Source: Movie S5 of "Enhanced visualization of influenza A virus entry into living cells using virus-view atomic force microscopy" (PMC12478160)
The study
The authors combine a low-force atomic force microscope (AFM), fitted with a soft, ultra-narrow cantilever, with a confocal microscope, to film single influenza A virions and the cell membrane during virus entry into living MDCK (dog kidney) cells.

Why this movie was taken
It follows one virion on the cell surface while clathrin is imaged in the same area. MDCK cells stably expressing clathrin light chain a fused to EGFP (CLCa-EGFP) were inoculated with Alexa Fluor 594-labelled influenza A/WSN (H1N1), about 200 particles per cell, at 37 °C. Left panel: AFM surface topography, brighter is higher, height range 400 nm. Middle: virus fluorescence (magenta). Right: CLCa-EGFP (green). All show the same field, 6.0 × 4.5 µm. Yellow arrowheads mark the tracked virion and, when present in the right panel, the clathrin site of interest. Frames are 5 s apart, 0 to 80 s on the printed clock. Scale bar 1000 nm.

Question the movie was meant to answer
How does a virion move on the cell surface over time, and how does its movement relate to the clathrin signal at its position?

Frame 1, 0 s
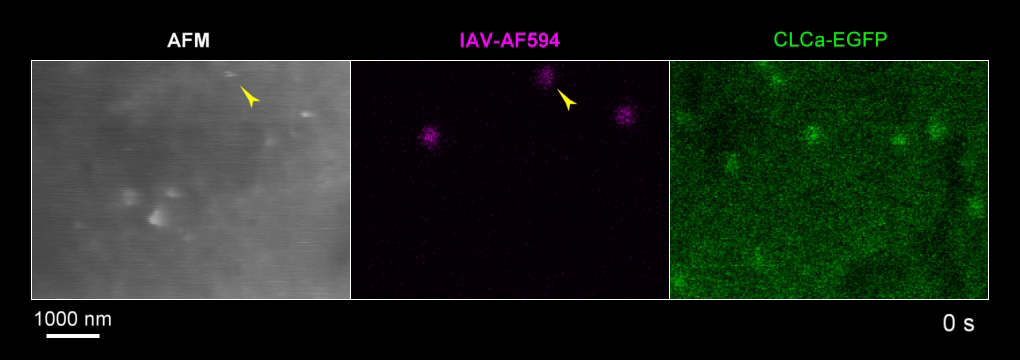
Influenza A virions are sitting on the surface of a living MDCK cell, and the question is how one of them moves relative to the clathrin machinery beneath it. From other work, viral haemagglutinin binds sialic acids on surface glycans. Each bond is weak, but many together hold the virion, while neuraminidase cleaves sialic acids. Bond turnover and cleavage let a virion roll or slide until it binds more firmly or is captured. Clathrin, recruited by adaptors, assembles into coats that bend the membrane inward, and a virion can enter through an existing pit or one that forms beneath it.

At 0 s, the tracked virion is outside and exposed: a small raised particle in AFM coincides with its Alexa 594 signal. No distinct CLCa-EGFP spot lies under it, so it has no detectable coat yet, though a few clathrin molecules could be lost in the diffuse, probably cytosolic signal. The cell does have coats elsewhere, seen as scattered puncta. A second virion, also raised, lies a few hundred nanometres from one punctum. A third has fluorescence but no clear bump, so it may already be internalised or simply hidden by the topography. The taller bumps without virus signal are probably membrane protrusions.

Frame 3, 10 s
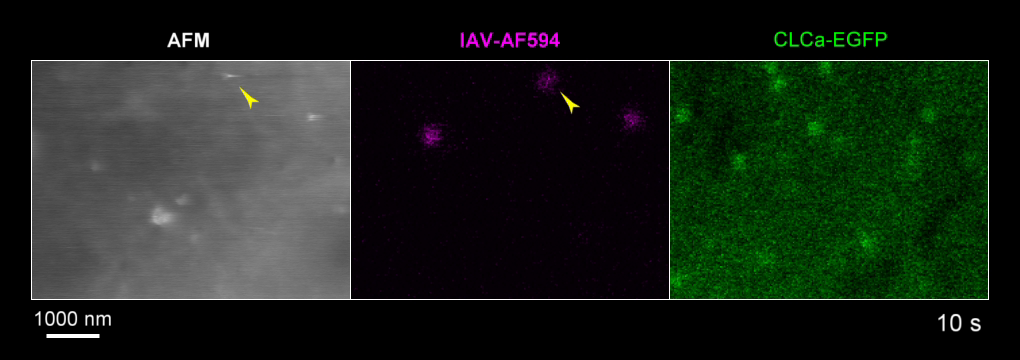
The tracked virion stays bound but not rigidly fixed: its AFM bump shifts only about 30 nm in 10 s, while its fluorescence shifts about 90 nm, more than measurement jitter, since the virion without a bump stays within about 20 nm. No distinct CLCa-EGFP spot forms beneath the tracked virion, so attachment has not yet led to detectable coat assembly.

The second virion moves roughly 130–150 nm in both AFM and fluorescence, partly in the same direction. It may be carried by local membrane, rolling on its sialic acid bonds, or both. Its neighbouring clathrin punctum moves away, giving no sign of capture.

The cell's own coats are active. At one punctum a small dark depression at 0 and 5 s gives way to a raised swelling at 10 s, under brightened clathrin. Two other puncta disappear by 10 s after a swelling was seen at each. In earlier AFM work on COS-7 cells, actin-driven swelling caps a closing clathrin pit (PMC5953504), so these are probably pits closing and uncoating, although vesicle release is not seen. Another punctum appears brightly within 5 s, so clathrin-bearing vesicles may also be moving into focus.

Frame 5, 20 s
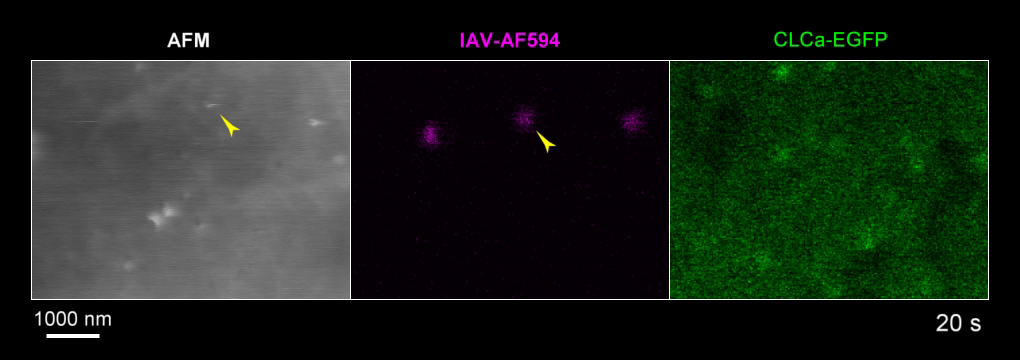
The tracked virion has switched from holding its place to travelling across the cell surface: it covers roughly 650–850 nm by 20 s, in much the same direction over both 5 s steps. Its AFM bump and Alexa 594 signal make the same trip, the fluorescence ending about 270 nm ahead, as expected if the channels catch a moving particle at different moments. It is therefore still exposed outside the cell rather than being carried in a vesicle.

The other two virions shift far less, which argues against whole-cell drift or broad membrane flow. Movement on this virion's own contacts is more likely, with haemagglutinin bonds re-forming as others release or neuraminidase cleaves sialic acids; on receptor-coated glass, influenza virions move this way without a cell (PMC5366856). Local actin-driven transport or a push from the AFM tip remains possible, though two virions in a companion recording at 27 °C took similar steps with and without AFM scanning.

No distinct CLCa-EGFP spot lies under the virion along its path or at its new position, so this movement needs no detectable coat. Elsewhere, the swelling that rose over a pit at 10 s vanishes with its clathrin by 15 s. At another long-lived punctum, a depression at 15 s becomes a swelling at 20 s, so the cell is probably closing pits on its own schedule, independently of this virion.

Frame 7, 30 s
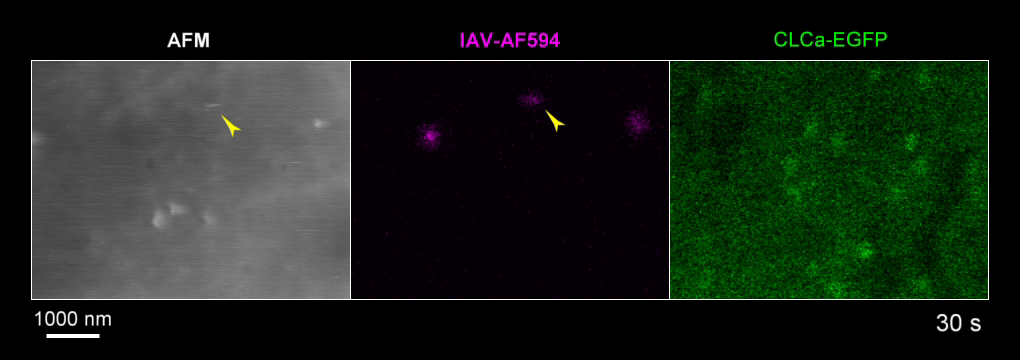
The tracked virion has stopped advancing and doubled back, so it slowed without becoming firmly anchored. Its AFM bump goes about 150 nm further along its earlier course by 25 s and returns by 30 s, ending almost where it was at 20 s. Its Alexa 594 signal also turns back, retreating nearly 400 nm, close to half of the previous run. The channels agree on the reversal but not its size; the narrow AFM streak and flattened, dimmer fluorescence at 30 s suggest that the virion moved while being scanned. A back-and-forth path fits bond exchange among sialic acids better than steady transport in one direction, although nudging by the tip remains possible.

The exposed neighbour moves about 100 nm. The virion without a clear bump stays put, consistent with tight binding or internalisation.

No distinct CLCa-EGFP spot lies under the tracked virion, so its slowing cannot be credited to detectable coat capture. Elsewhere, the pit that swelled at 20 s loses its clathrin by 25 s while the swelling remains, then the swelling flattens by 30 s: the order expected of a pit that closes and uncoats. Another bright punctum disappears, several become clearer, and a persistent one brightens.

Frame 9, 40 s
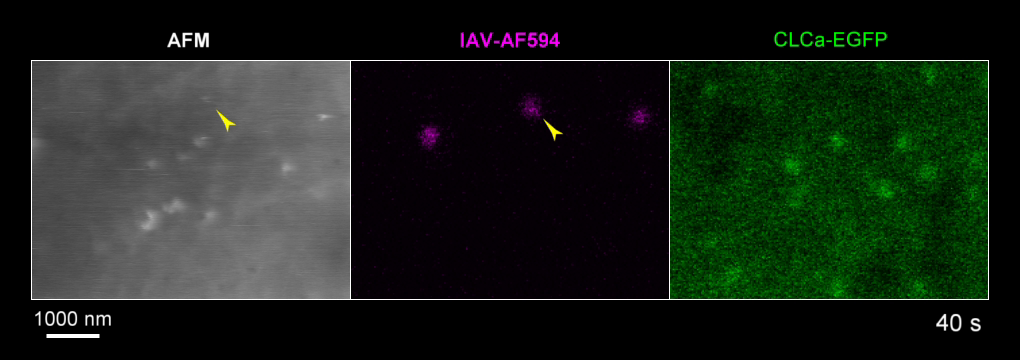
The tracked virion is still bound but is now wandering locally rather than travelling. Each 5 s step covers roughly 130–230 nm, yet it ends only about 170 nm from its 30 s position. AFM and Alexa 594 disagree on direction, so part of this may be scan timing. The exposed neighbour drifts about 120–160 nm, but in fluorescence the two virions move in opposite directions, so shared membrane motion cannot explain it all. No distinct CLCa-EGFP spot lies beneath the tracked virion; the nearest clear one is about 700 nm away.

Around it, the cell surface becomes active. Three bumps without virus signal emerge or sharpen, each within about 100 nm of a clathrin punctum. At one site, a small dark depression under clathrin gives way to a bump as the punctum brightens. In earlier AFM work on COS-7 cells, actin-driven membrane swelling caps closing clathrin pits (PMC5953504), so this is probably similar, though closure is not shown. These puncta are therefore likely plasma-membrane coats, not just passing vesicles, working independently of the virion.

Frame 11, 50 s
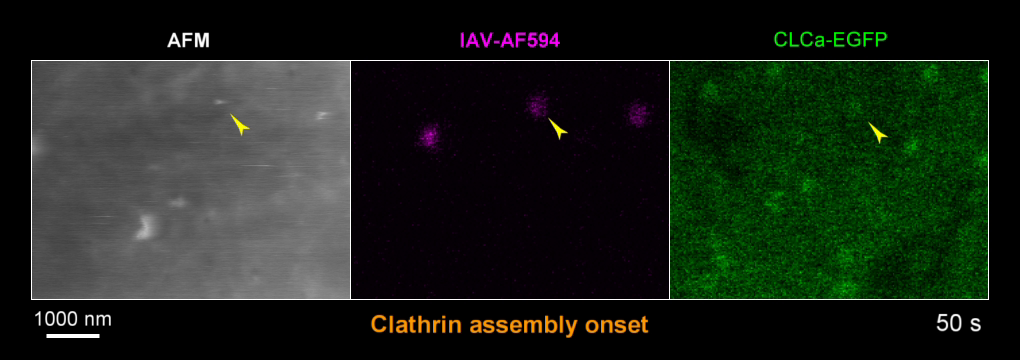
The tracked virion has paused, and clathrin now begins to appear beneath it. Its AFM bump moves about 270 nm by 45 s, though its Alexa 594 signal shifts only about 100 nm, then both stay within about 40 nm to 50 s. At 45 s CLCa-EGFP there is no higher than background scatter. At 50 s a spot stands clearly above that scatter within 100 nm of the virion, at roughly half the brightness of the clearest puncta elsewhere, and the authors mark it as assembly onset. The virion therefore slowed before clathrin became detectable, so perhaps a longer stay lets clustered receptors recruit adaptors and clathrin, although chance initiation nearby is possible. In other work, influenza virions have been seen to have new clathrin pits form at their binding site (reviewed in PMC2592694), which fits this order.

Meanwhile, the three clathrin-associated swellings complete a sequence: their puncta disappear or nearly so by 45 s, while the bumps remain, then flatten almost completely by 50 s. That order strengthens the idea of pits closing and uncoating, although abortive coats could also disassemble, and vesicle release is not seen.

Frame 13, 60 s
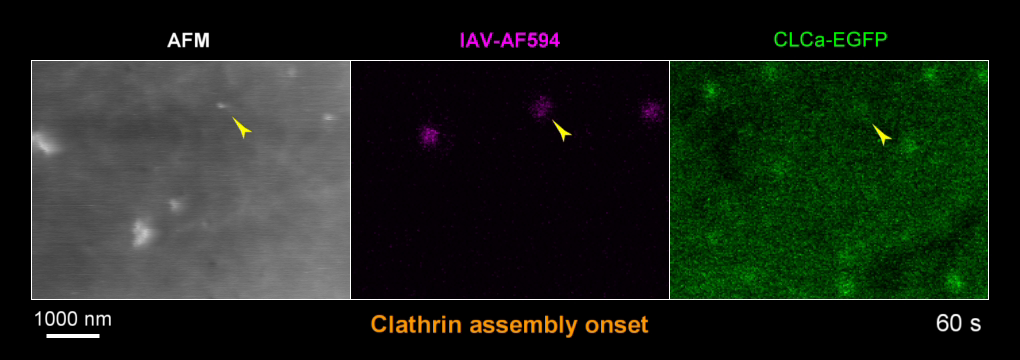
Clathrin stays under the slowed virion but is not yet clearly growing. The CLCa-EGFP spot holds nearly the same brightness from 50 to 60 s, above background scatter in all three frames and within about 100 nm of the Alexa 594 signal, so a passing vesicle is less likely than a small coat. The virion's AFM bump moves less than 100 nm in 10 s, while the exposed neighbour, with no spot beneath it, moves about 140 nm in AFM and 260 nm in fluorescence, partly in the same direction. The tracked virion's bump also changes from a drawn-out streak to a more compact shape, as if it were held more firmly against each scan line. It stays raised: it is still outside.

Elsewhere, a persistent clathrin punctum with a small dark depression at 50 s gains a swelling at 55 s. The swelling is lower by 60 s, though its clathrin is then at its brightest. Membrane can therefore rise over a pit before any clathrin is lost, perhaps as actin pushes it up. A larger protrusion grows near the field's edge without a distinct clathrin spot, probably an actin-based ruffle.

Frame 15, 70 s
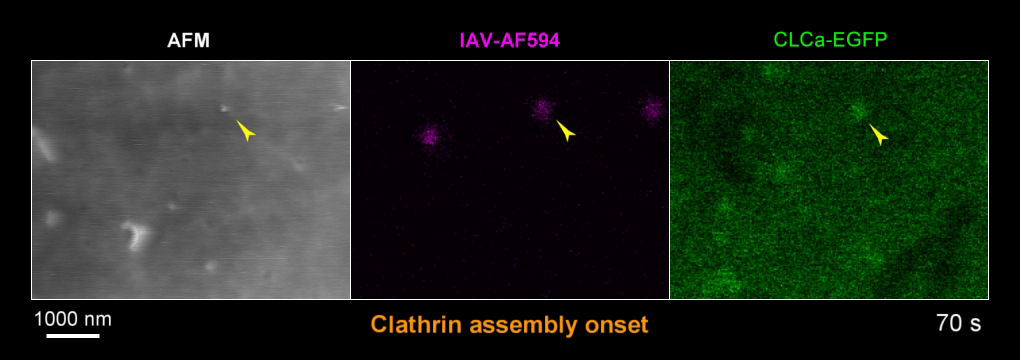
Clathrin is now accumulating beneath the virion, making a growing coat convincing. The CLCa-EGFP spot strengthens at 65 s and again at 70 s, to nearly twice its 50–60 s level and among the brightest in the field, while several unrelated puncta fade, so a general rise in brightness cannot explain it. It stays within about 100 nm of the Alexa 594 signal. The virion shifts less than 100 nm net in both AFM and fluorescence. Its neighbour, with no distinct clathrin spot, moves about 290 nm in AFM, though only about 40 nm net in fluorescence. Receptors coupled to the assembling coat probably help confine the tracked virion, but it slowed first, so clathrin may reinforce that arrest rather than cause it. Its bump remains exposed: this is not yet uptake.

The virion without a clear bump, motionless all along, also begins to gain weak clathrin at 65 and 70 s, so a second virion may be recruiting a coat after a long stay in one place.

Away from virions, the punctum that had swelled at 55 s loses both swelling and clathrin by 65 s. Another small depression with faint clathrin becomes a bump as clathrin brightens at 65 s; by 70 s the bump enlarges while clathrin largely fades. Both suggest, without proving, pit closure.

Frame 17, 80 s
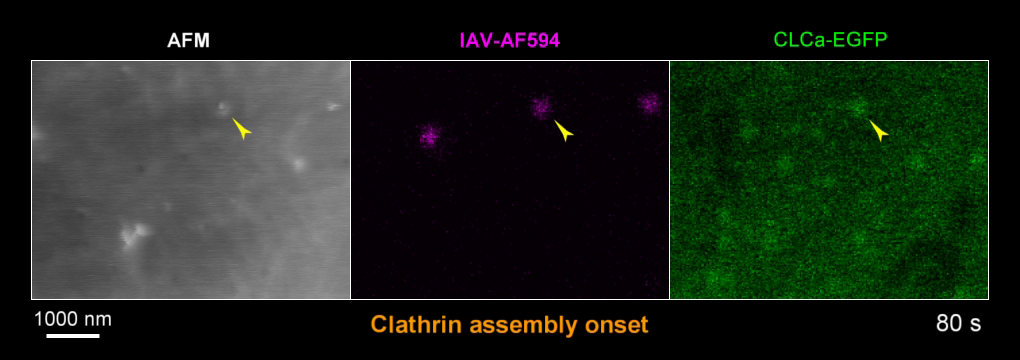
The virion remains held in place over a clathrin coat whose growth has levelled off. Over 10 s it shifts less than about 50 nm in AFM and fluorescence, while its exposed neighbour, with no clear clathrin spot, moves roughly 130–150 nm. The CLCa-EGFP spot keeps its 70 s brightness at 75 and 80 s, about twice its level at onset and among the brightest in the field. In COS-7 cells coats grow for tens of seconds, then hold steady, and the membrane begins to invaginate about 30 s after clathrin appears (PMC5953504), so this coat is about the age at which a pit could begin to form. At 80 s a rounded swelling roughly 300 nm wide surrounds the virion's bump, absent 5 s earlier. It resembles the swellings at other clathrin sites and may be actin lifting membrane around the virion, but it is seen in one frame only. The virion remains exposed, so the movie ends before uptake.

The motionless virion without a bump still has weak clathrin within about 100 nm, strongest at 80 s. That fits a virion still at the plasma membrane, though a clathrin-bearing endosome could look similar.

Away from virions, a small depression stays within about 100 nm of a persistent clathrin punctum, probably an open coated pit. Several small swellings flatten, while another without clathrin directly beneath it grows, supporting actin-driven protrusion as a separate activity.

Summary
Influenza virions hold to sialic acids on the MDCK surface through many weak haemagglutinin bonds. Bond turnover, perhaps helped by neuraminidase, can let them move; clathrin, recruited by adaptors, can build a coat beneath them. Here the tracked virion shifted less than 100 nm until 10 s, then travelled about 650–850 nm by 20 s with its AFM bump and Alexa 594 signal making the same trip. It then doubled back and wandered locally until 45 s, with the two channels often disagreeing on the size of each step. It was nearly still from 45 to 50 s, when CLCa-EGFP appeared beneath it. The spot held steady to 60 s, nearly doubled by 70 s and stayed at that level to 80 s. During the last 10 s the virion shifted less than about 50 nm, and a swelling rose around it at 80 s. It stayed exposed, so uptake was not seen. Elsewhere, without virus signal, clathrin puncta repeatedly went from small depression to raised swelling and then lost their clathrin, showing that the cell kept probably closing pits of its own.

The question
The movie answers largely for the order of events, but not for cause. The virion made a fast run from 10 to 20 s, reversed, wandered, then nearly stopped. All the fast movement occurred without a distinct clathrin spot. Its spread of positions fell from about 130–160 nm (20–45 s) to about 45–60 nm (50–80 s, with clathrin), while the exposed neighbour, without a spot, kept a spread of about 130 nm in the later period. However, the virion had already slowed by 30 s and paused at 45–50 s, so clathrin may reinforce arrest rather than start it. The virion without a bump supports that: it was motionless for about a minute before any clathrin was detectable near it. The order could reflect a longer stay promoting assembly, or undetectable early clathrin. One clear case cannot establish cause.

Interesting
First, virus-free swellings appear at clathrin puncta from the first frames to 70 s. At several, a small dark depression comes first, and clathrin disappears within about 5–10 s of the swelling. In COS-7 cells, actin-driven swellings cap closing clathrin pits (PMC5953504), so these are probably the same, although some swellings have no clathrin beneath them. Imaging dynamin and actin, with Arp2/3 inhibition, would test this.

Second, one virion without a clear bump moves no more than about 30 nm per step throughout, then gains weak clathrin from 65 to 80 s. It may lie in a shallow fold at the plasma membrane and be recruiting a coat; an endosome acquiring clathrin, or chance overlap, is possible. A membrane-impermeant antibody or quencher would show whether it is outside.

Third, the tracked virion's bump becomes more compact after 50 s, then is surrounded at 80 s by a swelling roughly 300 nm wide, 30 s after clathrin onset. The first fits a firmer hold against the scanning tip; the second may be membrane rising around it, as raised membrane also lies at a virion in the last 25 s before its marked internalisation in a companion recording. Confidence is low, from one frame. Longer recording, with actin inhibition, neuraminidase inhibition and clathrin depletion, would separate these.

